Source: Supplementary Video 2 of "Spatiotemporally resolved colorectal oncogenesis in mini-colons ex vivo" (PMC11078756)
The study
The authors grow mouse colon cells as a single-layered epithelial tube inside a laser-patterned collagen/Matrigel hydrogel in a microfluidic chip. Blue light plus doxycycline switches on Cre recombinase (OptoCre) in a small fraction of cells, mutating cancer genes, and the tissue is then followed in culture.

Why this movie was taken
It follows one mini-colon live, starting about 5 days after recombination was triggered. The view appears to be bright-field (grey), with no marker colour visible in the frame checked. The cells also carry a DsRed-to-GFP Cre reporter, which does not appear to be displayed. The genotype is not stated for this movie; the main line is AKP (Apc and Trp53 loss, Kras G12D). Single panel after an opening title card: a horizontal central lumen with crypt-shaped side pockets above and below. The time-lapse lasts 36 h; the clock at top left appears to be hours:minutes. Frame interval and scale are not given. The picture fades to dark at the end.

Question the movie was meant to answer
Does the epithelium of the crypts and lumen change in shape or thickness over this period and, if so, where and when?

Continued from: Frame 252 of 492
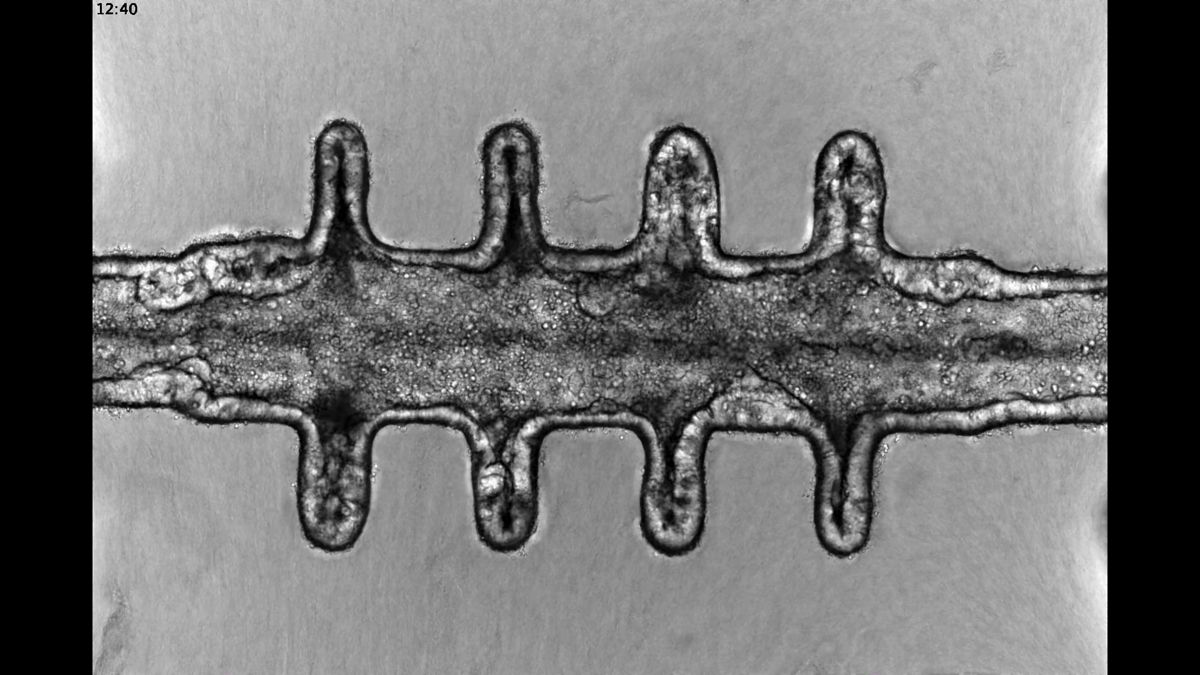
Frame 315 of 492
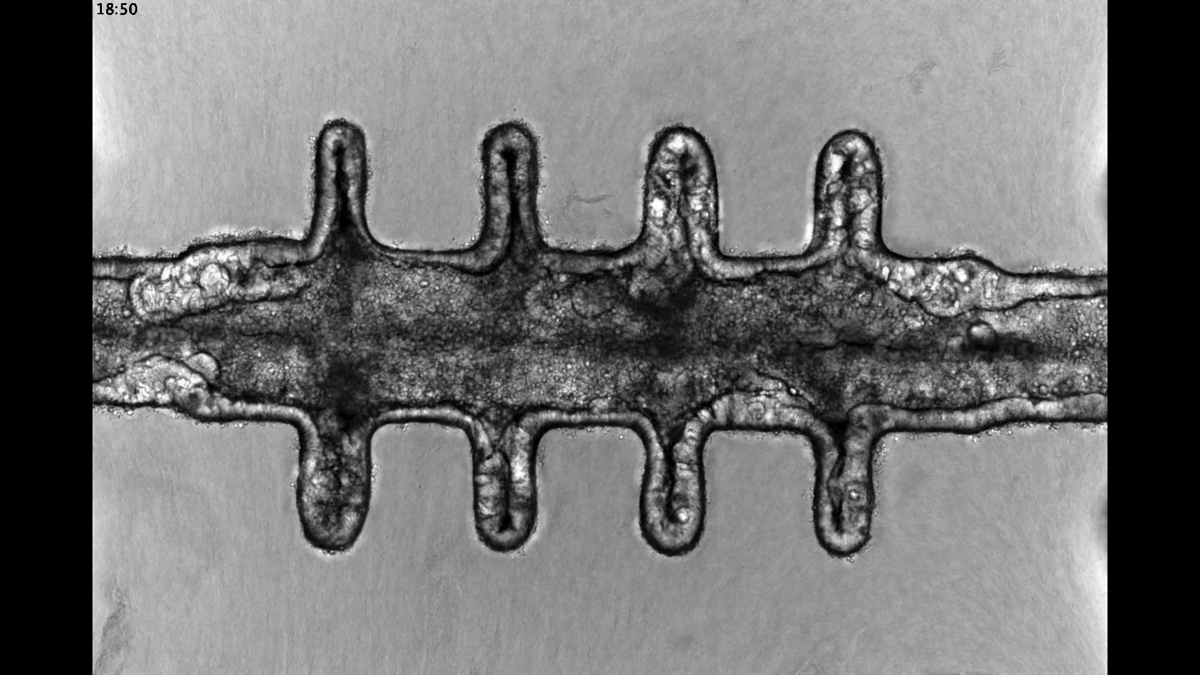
The epithelium gains bulk mainly in the lesions flanking the crypt array, while much of the thin tube wall keeps its even depth. Over these six hours the gap between the two lesions facing each other before the first crypts narrows by about a third, with both edges advancing, and the upper lesion beyond the last crypt deepens by about 30%; rounded compartments enlarge inside them. Mutant proliferation with fluid-filled cysts or swollen cells would produce both changes, so their mottled texture need not mean solid cell stacking, as I suggested. The lower-wall dome instead flattens, more like drainage or relaxation than steady growth, but it leaves a layer still more than twice as deep as the thin wall.

Crypt walls change too: the fourth lower crypt gains a rounded body in a thickened side wall, displacing its lumen. The second lower crypt's bright cluster dims and elongates into a column along one wall, making a free trapped body less likely. Crypt narrowing has largely slowed.

The main tube becomes darker and more finely granular, probably as uncleared shed cells pack and break down. From about 15:20 a larger, sharply outlined round body sits near the last upper lesion's tip, where smaller ones already lay, perhaps a shed clump or cyst.

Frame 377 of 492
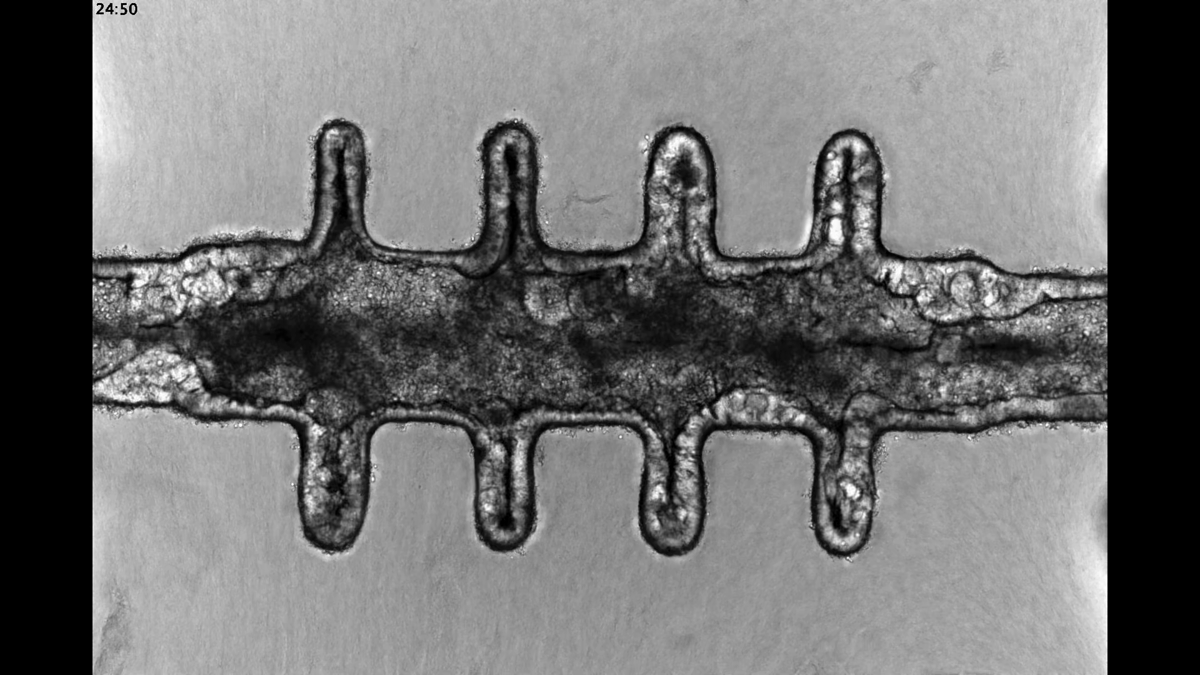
The epithelium begins to protrude at crypt mouths as well as in the tube lesions. A rounded body rises at the mouth of the first lower crypt from about 19:30 and enlarges into the main lumen, and a similar bulge lifts from the lip of the fourth lower crypt by 22:10 and grows until 24:50. Crowded mutant cells buckling at the neck could do this, as could a cyst or extruded cells. The fourth lower crypt's side wall also holds a larger, brighter cluster, so its local thickening persists. Between the second and third upper crypts, a second rounded lobe appears beside the older curved outline.

The outer tube lesions keep large rounded compartments and advance more slowly: the two left lesions close about another third of the gap between them, and the last upper one deepens by less than 10%. The dome stays low, but as a plaque of tall, striated tissue, which fits packed columnar cells better than fluid.

Dense dark material gathers between the two left lesions within about 20 minutes, at 23:30–23:50. That is too abrupt for proliferation, so shed cells and debris have probably shifted and packed against this narrowed stretch. The round body near the last upper lesion's tip shrinks to a remnant by 20:50, which favours a transient cyst or shed clump over a stable outgrowth.

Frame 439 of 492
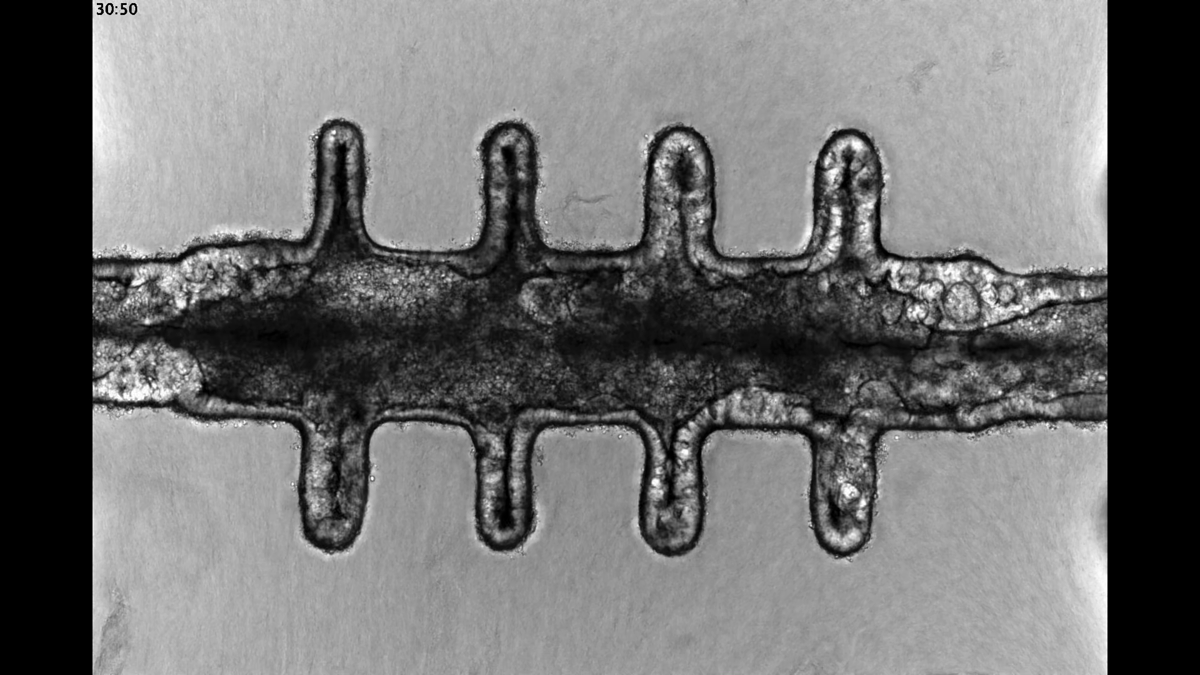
The mini-colon keeps remodelling locally rather than thickening throughout: the thin tube wall between most crypts stays even. The fourth lower crypt changes most. Granular tissue fills more of its upper shaft, leaving the dark lumen clearest near the base, and its mouth bulge now has a broad, rounded luminal outline that lies more beside the mouth, over the tube wall. Mutant cells crowding inward would explain this, although extruded cells trapped in the neck could contribute.

The first lower crypt's mouth body loses its sharp outline between about 25:20 and 26:20, but a broader, dimmer rounded contour lies over the same mouth from about 26:30 and remains. A body that collapsed and reformed, or one hidden by moving debris, would look like this, so it cannot be called lost.

The outer lesions still advance slowly. The upper one beyond the last crypt deepens by about 10% as its largest rounded compartment widens, favouring fluid-filled cysts or swollen cells over simple stacking, and the two left lesions come within a narrow cleft of each other. Patchy dark material gradually joins into a midline band, probably because shed cells keep accumulating and compacting without clearance.

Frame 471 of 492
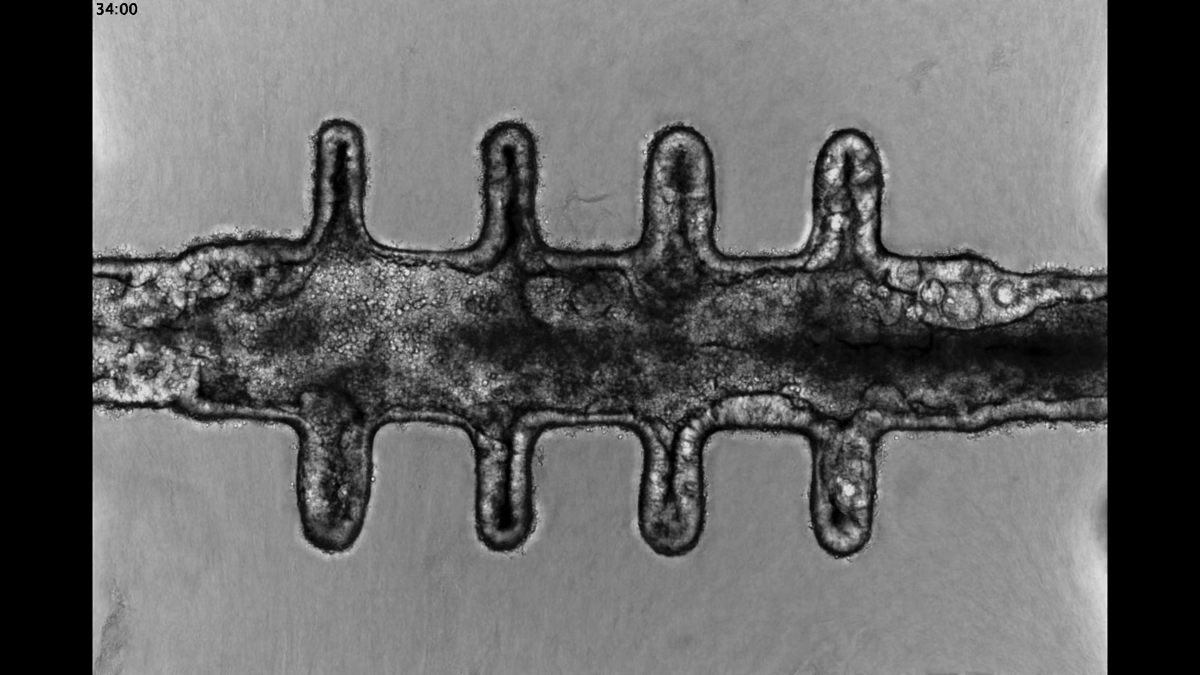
The mini-colon abruptly loses much of the shed-cell band from the first half of its main tube between 30:50 and 31:20, while the lumen beyond the last crypts darkens. This speed and direction suggest that flow or a pressure change pushed the debris along, so my picture of accumulation without clearance was incomplete; in open-ended intestinal tubes on chips, such access is what allows dead cells to be removed (PMC9712807). The newly exposed small round cells could be epithelium seen face-on or a remaining shed layer, so they are not evidence of sudden growth.

The epithelium gives slightly in the same step. The first lower crypt widens by about 8% along its whole shaft within an hour, the tube widens by 1–2% and soon settles back, and the fourth lower crypt briefly narrows. Changes this fast fit pressure or debris forced into a blind pocket better than mutant cells crowding. Granular material obscures the first lower crypt's lumen, and the rounded contour at its mouth becomes clearer.

The two lobes between the second and third upper crypts are also better outlined, probably because clearing exposed them. The last upper lesion keeps its rounded compartments without advancing, and most of the thin tube wall stays even.

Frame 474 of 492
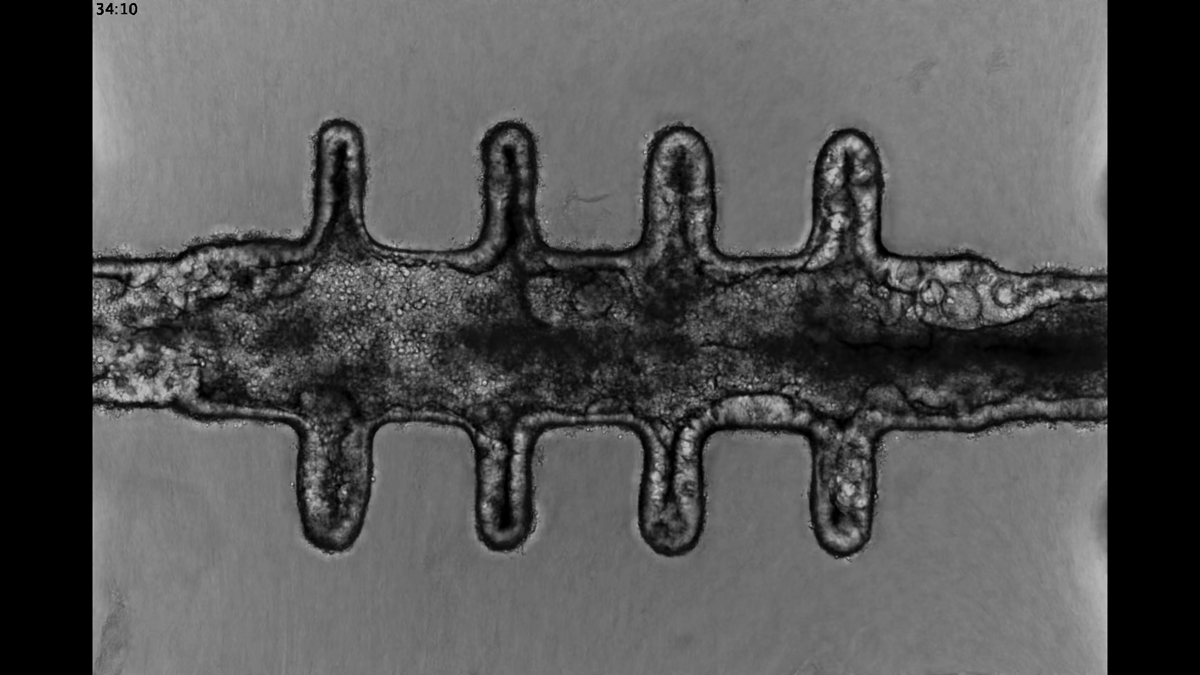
The mini-colon gains no measurable wall thickness between 34:00 and 34:10. The crypts, the low dome and the lesion beyond the last upper crypt keep their outlines, as expected over ten minutes of growth. The overall dimming is the movie's closing fade, not tissue darkening.

Contents inside the lesions are more mobile than their outer edges. In that upper lesion, the outermost rounded compartment goes from a nearly complete ring around a bright centre to an open crescent, while its larger neighbours persist. In the fourth lower crypt, the single bright round body becomes less compact and more irregular. Single-step changes like these are too quick for division to explain; they probably reflect fluid-filled cysts deforming, or swollen or dying cells turning or breaking up, though a small focus shift could contribute. The lesion's volume may therefore combine added cells with trapped fluid and debris, so its size alone would overstate proliferation.

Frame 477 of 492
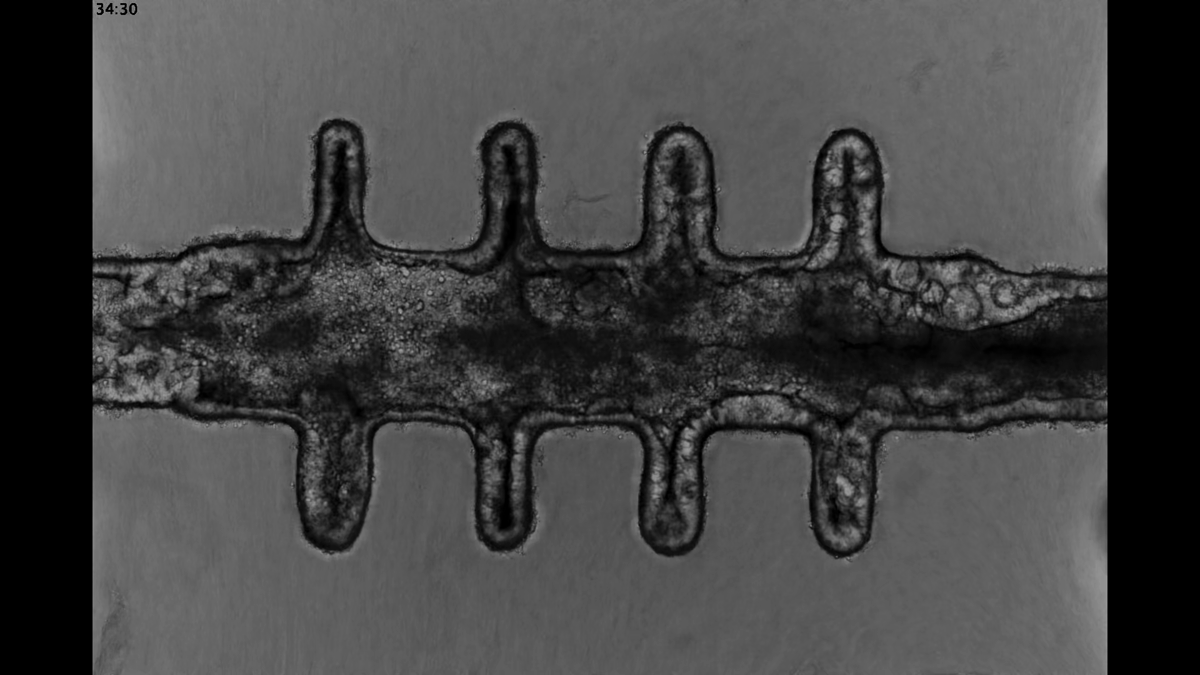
The mini-colon holds its overall form from 34:10 to 34:30. The lesion beyond the last upper crypt keeps its luminal edge, and the crypts, the low dome and the thin tube wall keep their depth. Twenty minutes covers little of a cell cycle, so this neither supports nor excludes continuing proliferation; the darkening is still the closing fade.

Movement remains inside the lesions. In the fourth lower crypt, the bright material draws into a narrower, oblique body by 34:20 and then stays put, while the crypt wall around it does not move. A dying or extruded cell turning or deforming in the crowded lumen would do this, though a slight focus shift could contribute. In the last upper lesion, the outermost compartment keeps a ring-like outline around a bright centre, so I probably made too much of its opening into a crescent: a tilt or focus change is likelier than a cyst breaking up. Its persistence, like that of its larger neighbours, fits enclosed cysts or swollen cells.

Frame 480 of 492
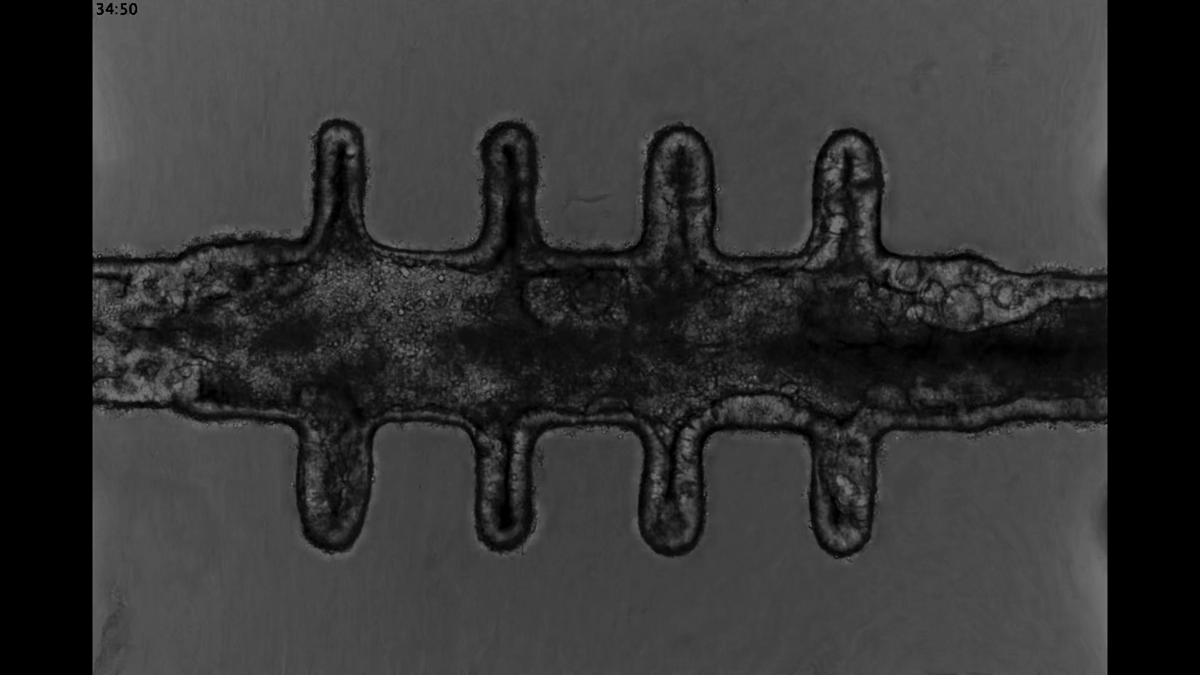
The mini-colon keeps its overall form from 34:30 to 34:50. The last upper lesion holds the same depth and luminal edge, the dome stays low, and no crypt wall or thin tube stretch measurably thickens. Twenty minutes is too short to judge proliferation, and the continuing dimming is the closing fade.

The rounded compartments in that upper lesion persist, including the outermost ring around its bright centre, which supports enclosed cysts or swollen cells over passing debris. In the neighbouring fourth upper crypt, a bright rounded body in the upper shaft becomes streaked and loses its clear outline, while a second body nearer the neck stays put and the crypt's gel-facing outline does not move. A swollen or dying cell deforming or breaking up could do this, though a slight focus shift or the fade could contribute. The crypt's contents therefore change without any matching change in its shape, so they are a poor measure of wall growth.

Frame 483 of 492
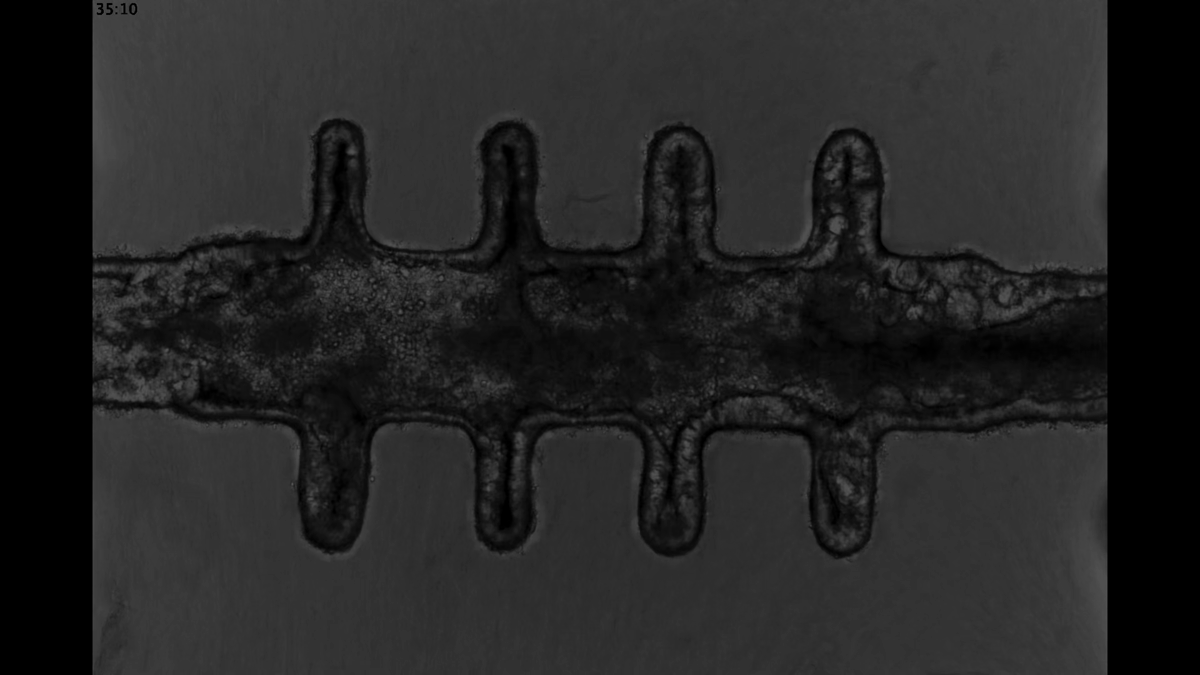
The mini-colon holds most of its form from 34:50 to 35:10. The low dome, the lesion beyond the last upper crypt and seven of the eight crypts keep their outlines, and the thin tube wall gains no measurable depth. The exception is the first lower crypt, which narrows by about 6% along its shaft in a single ten-minute step, undoing most of the widening it gained when the debris band moved. Such quick, reversible stretch fits an elastic epithelium in a soft gel being distended and then relieved, not cells being added and lost. The dimming is the closing fade.

Within the upper lesion, the large rounded compartments stay in the same places beneath an unchanged luminal edge. The outermost one varies slightly in the contrast of its ring and centre but remains a closed, rounded body, so it gives no sign of draining or rupturing. This persistence still fits fluid-filled cysts or swollen cells held within the thickened epithelium, though bright-field cannot tell them apart.

In the fourth upper crypt, the bright body near the neck also stays put, as expected if it is lodged in the crowded shaft or wall. The dark band in the main tube does not shift visibly either, so no further bulk clearance of shed material occurs.

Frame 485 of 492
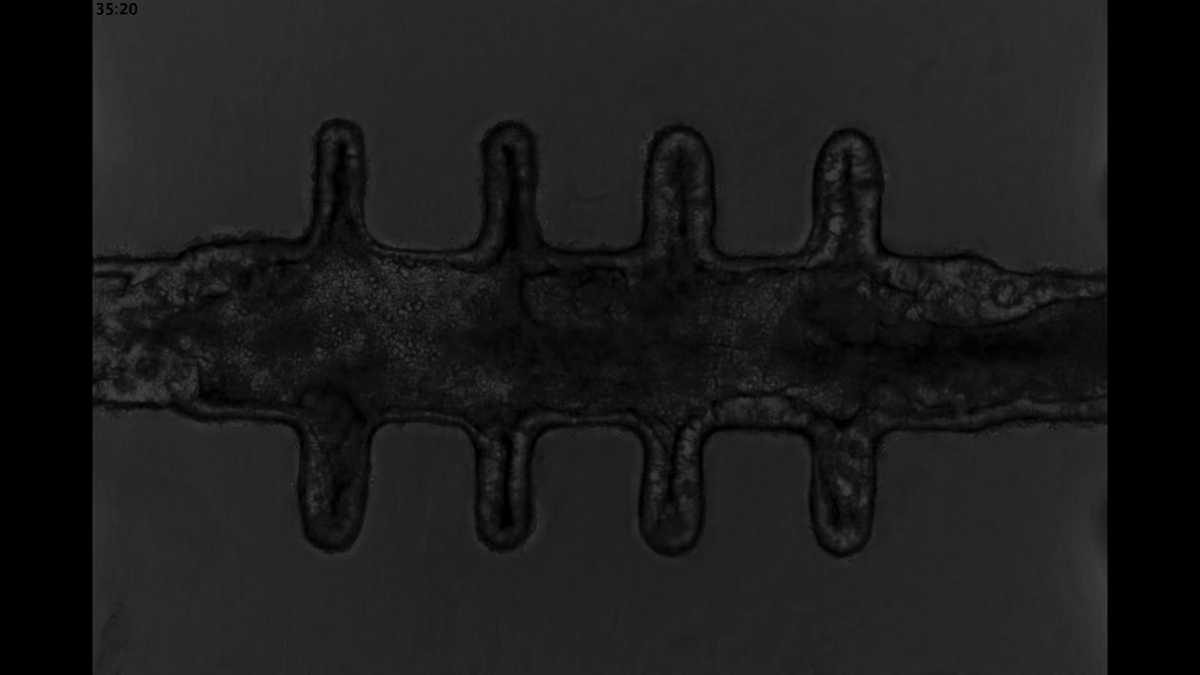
The mini-colon keeps its gross form from 35:10 to 35:20, with crypts, low dome and thin tube wall all holding their depth. As before, ten minutes is too short to test for growth, and the darkening is the closing fade.

The lesion beyond the last upper crypt changes inside without changing size. Its large middle compartment and the one nearest the crypt lose much of their clear outlines in one step, while the outermost compartment stays in place with a darker rim and a less open bright centre. The luminal edge does not sink, so a large fluid loss from the lesion is unlikely. Fluid-filled cysts or swollen cells could be deforming or turning, but because several compartments change together, a slight focus shift is at least as likely, with the fade adding to it. My emphasis on their unchanging appearance was therefore too strong: their positions persist, but their outlines do not reliably report volume.

